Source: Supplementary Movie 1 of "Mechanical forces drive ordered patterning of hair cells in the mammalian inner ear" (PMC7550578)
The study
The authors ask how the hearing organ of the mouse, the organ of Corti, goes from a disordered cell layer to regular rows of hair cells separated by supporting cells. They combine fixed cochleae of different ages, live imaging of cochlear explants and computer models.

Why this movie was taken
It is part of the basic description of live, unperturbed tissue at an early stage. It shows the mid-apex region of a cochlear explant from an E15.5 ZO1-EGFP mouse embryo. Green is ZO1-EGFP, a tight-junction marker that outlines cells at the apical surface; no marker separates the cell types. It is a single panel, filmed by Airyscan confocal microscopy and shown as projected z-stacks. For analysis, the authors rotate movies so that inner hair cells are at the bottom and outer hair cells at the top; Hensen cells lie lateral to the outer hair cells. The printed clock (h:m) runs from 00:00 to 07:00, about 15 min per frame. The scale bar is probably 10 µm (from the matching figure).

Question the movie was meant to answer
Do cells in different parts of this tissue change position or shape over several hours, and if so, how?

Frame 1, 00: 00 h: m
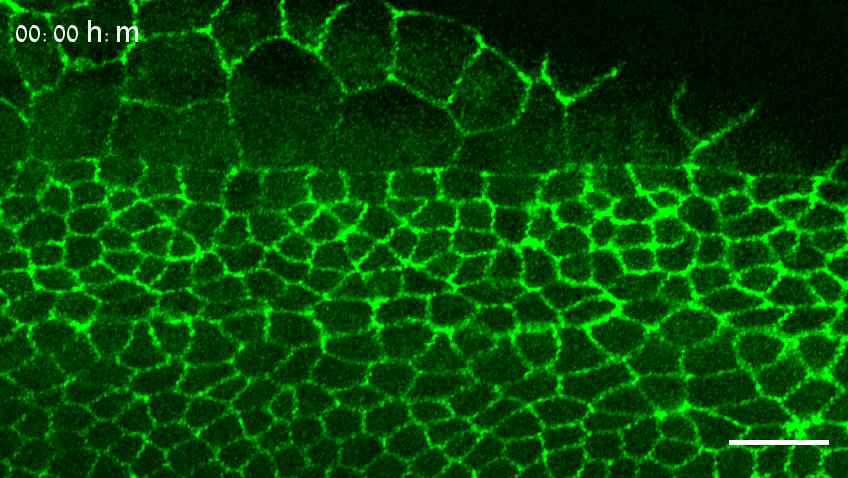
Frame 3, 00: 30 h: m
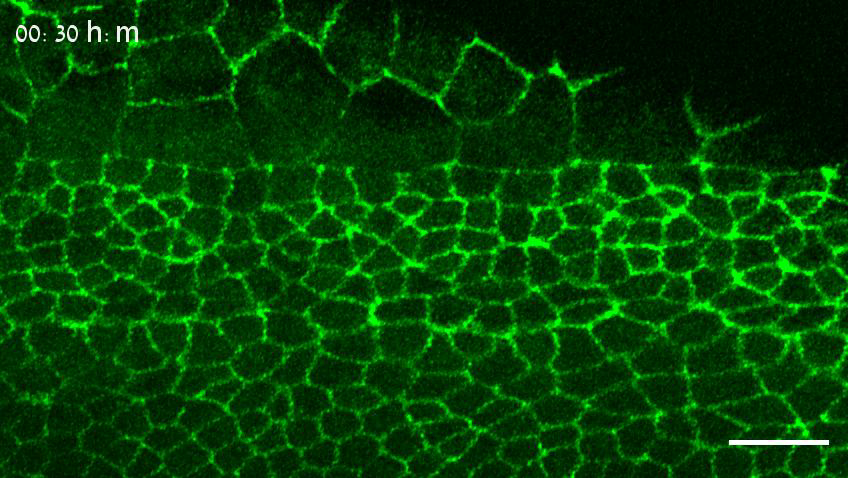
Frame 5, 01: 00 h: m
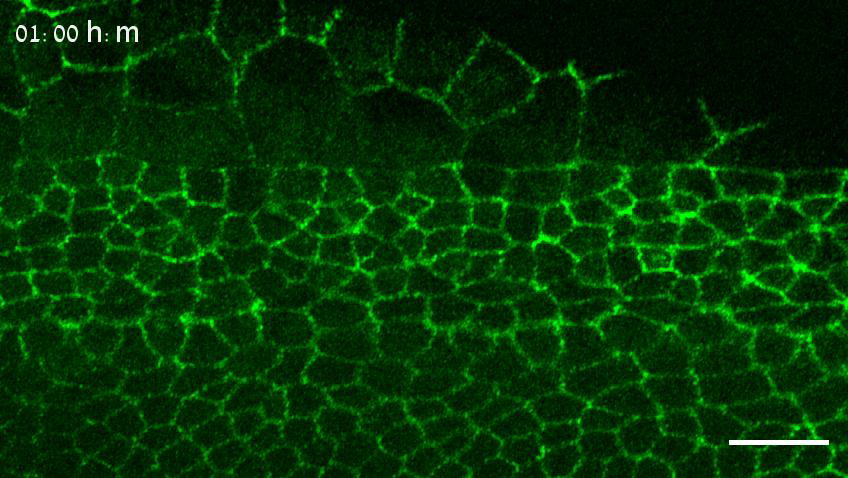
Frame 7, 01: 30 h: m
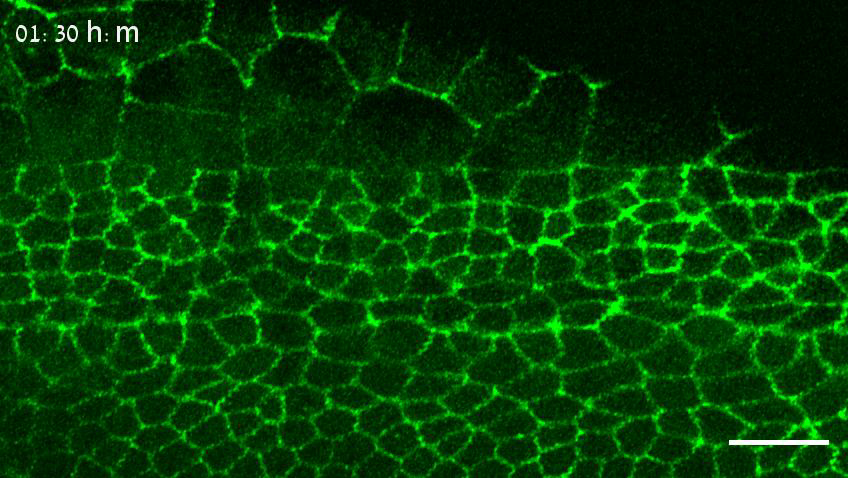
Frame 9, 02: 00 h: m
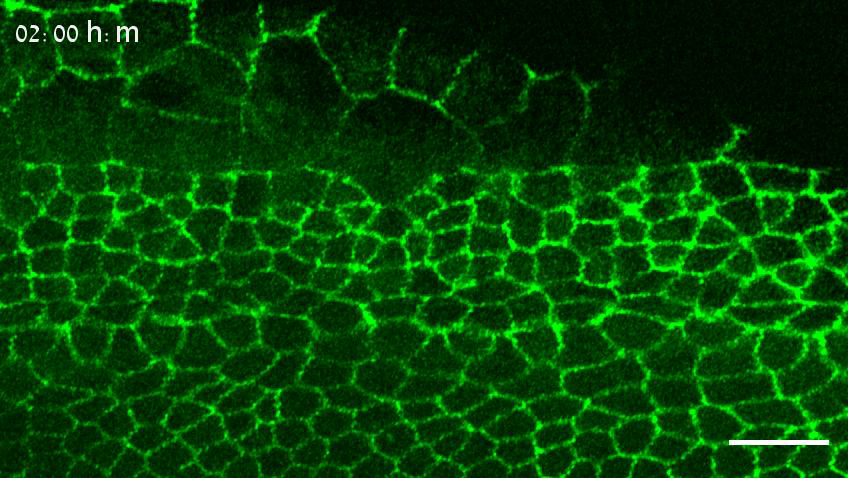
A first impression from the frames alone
Lateral epithelium slides along the organ's long axis while the inner hair cell side holds still or creeps the other way. Seen: mid-field Hensen vertices advance about 7-10 µm in seven hours, the probable inner hair cells largely keep their places, and the far medial cells creep the opposite way. The Hensen-sensory border stays at about the same height and orientation throughout, which argues against rigid rotation as well as whole-field drift. Inference: the compartments undergo real relative shear, which could force cells past one another during ordering. Uneven explant relaxation could produce the same displacement field, and the force source is not visible.

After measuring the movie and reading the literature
Hearing-organ shear is real but already published
In one cultured embryonic mouse cochlea, cells on the outer side of the hearing organ moved along its length relative to the inner hair cells, a real movement that is already the headline result of the paper the movie comes from.

The organ of Corti is a narrow strip: outer hair cells lie between Hensen cells laterally and pillar and inner hair cells medially. The first reader saw the lateral side of an E15.5 explant slide along the strip while the inner hair cell side stayed or crept back. What drives such motion, and whether it orders the cells, cannot be tested with these movies.

The motion itself is there. I tracked patches of the ZO1 network forward and back through all 29 frames. The lateral outer hair cells moved ahead of the inner hair cells at the same position in 10 of 10 columns of this one explant. Mid-field, Hensen junctions advanced about 8 µm in seven hours and the outer hair cell band 6 µm, while the inner hair cell row moved -1 µm and the far medial ridge -3.8 µm. The pattern is not rigid rotation, and the tracker passed static and known-shear controls.

Several measurements limit the claim. The tissue stretches lengthwise by about 15%, so the inner hair cell row stands still only at mid-field. Medial backward creep depends on the reference frame; what is shown is a lag behind the inner hair cells. Hensen tracking is the weakest, with 34 of 114 patches kept, and Hensen motion speeds up in the second half. Hensen cells lead the outer hair cells in only 6 of 9 columns and lag on the right. The steepest gradient lies at the medial outer hair cell/pillar/inner hair cell zone in 10 of 10 columns. This does not support a simple tow by Hensen cells at the surface, but a deeper force remains possible.

No independent E15.5 movie is supplied: Movies 3 and 7 are crops of this one. In the single E17.5 movie that could be measured, Hensen cells slide about 30 µm past stationary outer hair cells (by eye), with only about 2 µm of outer-to-inner shear. The authors plot a second E15.5 sample with the same sense. Explant relaxation remains a serious rival for part of the motion.

The paper already reports the finding. Its abstract names tissue-wide shear, Figure 2a-c plots it from this movie with values close to mine, and the text and model invoke Hensen cells as the source. A related lateral flow is known at E12.5 (PMC7935486). The observation is correct and of little new interest; only the medial profile, the stretch and the place of steepest shear were not found plotted, and those rest on one explant.

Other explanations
1. Uneven relaxation, curling or spreading of the cut explant. For: stretch of about 15%, IHC row diverging left and right, edge bowing up at right. Against: same sense in the second plotted sample; in the E17.5 explant Hensen cells slide while OHCs stay still, which bulk relaxation does not predict. About 0.35 as main cause.
2. Registration artefact. Methods hold the pillar row static with Matlab imregdemons; whether the supplied movie is the registered version is not stated. A rigid frame change cannot make relative motion, but a non-rigid warp could. Against a strong warp: the IHC row is not pinned along x. About 0.03. The backward sign of GER motion is frame-dependent: it shows only that GER lags the IHCs, in 12 of 12 columns.
3. Tilt or projection change: may add to stretch; hard to give opposite motion at one x. About 0.02.
4. Rigid rotation: excluded.
5. Hensen cells tow the OHCs (the authors' suggestion, a mechanism rather than an alternative to shear). They lead in only 6 of 9 columns and the steepest gradient is medial in 10 of 10. This does not support a simple apical tow, but cannot exclude sub-apical force, which is what the authors propose (Fig. 3b).

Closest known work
Nearest: PMC7550578 (the source; opened): same movie, same shear, same inference. Left as new: only the profile medial to the pillar row, the stretch, and where the gradient is steepest.
PMC7935486 (Ishii et al., eLife 2021; opened): base-to-apex multicellular flow with ERK waves on the lateral/floor side of E12.5 explants, reduced 79% by blebbistatin. Same: flow along the duct axis in explants. Differs: earlier, oscillatory, supracellular, no OHC/IHC shear.
PMC4393223 and PMC5593176: abstracts only, not opened; cochlear convergent extension.

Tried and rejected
A first script failed and one returned nothing; a coarser tracker clipped at the right edge and was replaced. Movie 2 Hensen tracking kept 3, 0 and 3 patches, so dots were used. Movies 3 and 7 rejected as repeats; tracking inside Movie 3 was not used. My earlier wording that motion was steady was dropped: Hensen motion accelerates. Neighbour exchange was not measured and is no longer claimed. Earlier affine errors from overlapping patches were replaced by a block bootstrap. Base/apex sense could not be assigned. Searches 19, 20, 25, 26, 30-32 and 36 returned no other live OHC-IHC shear paper.

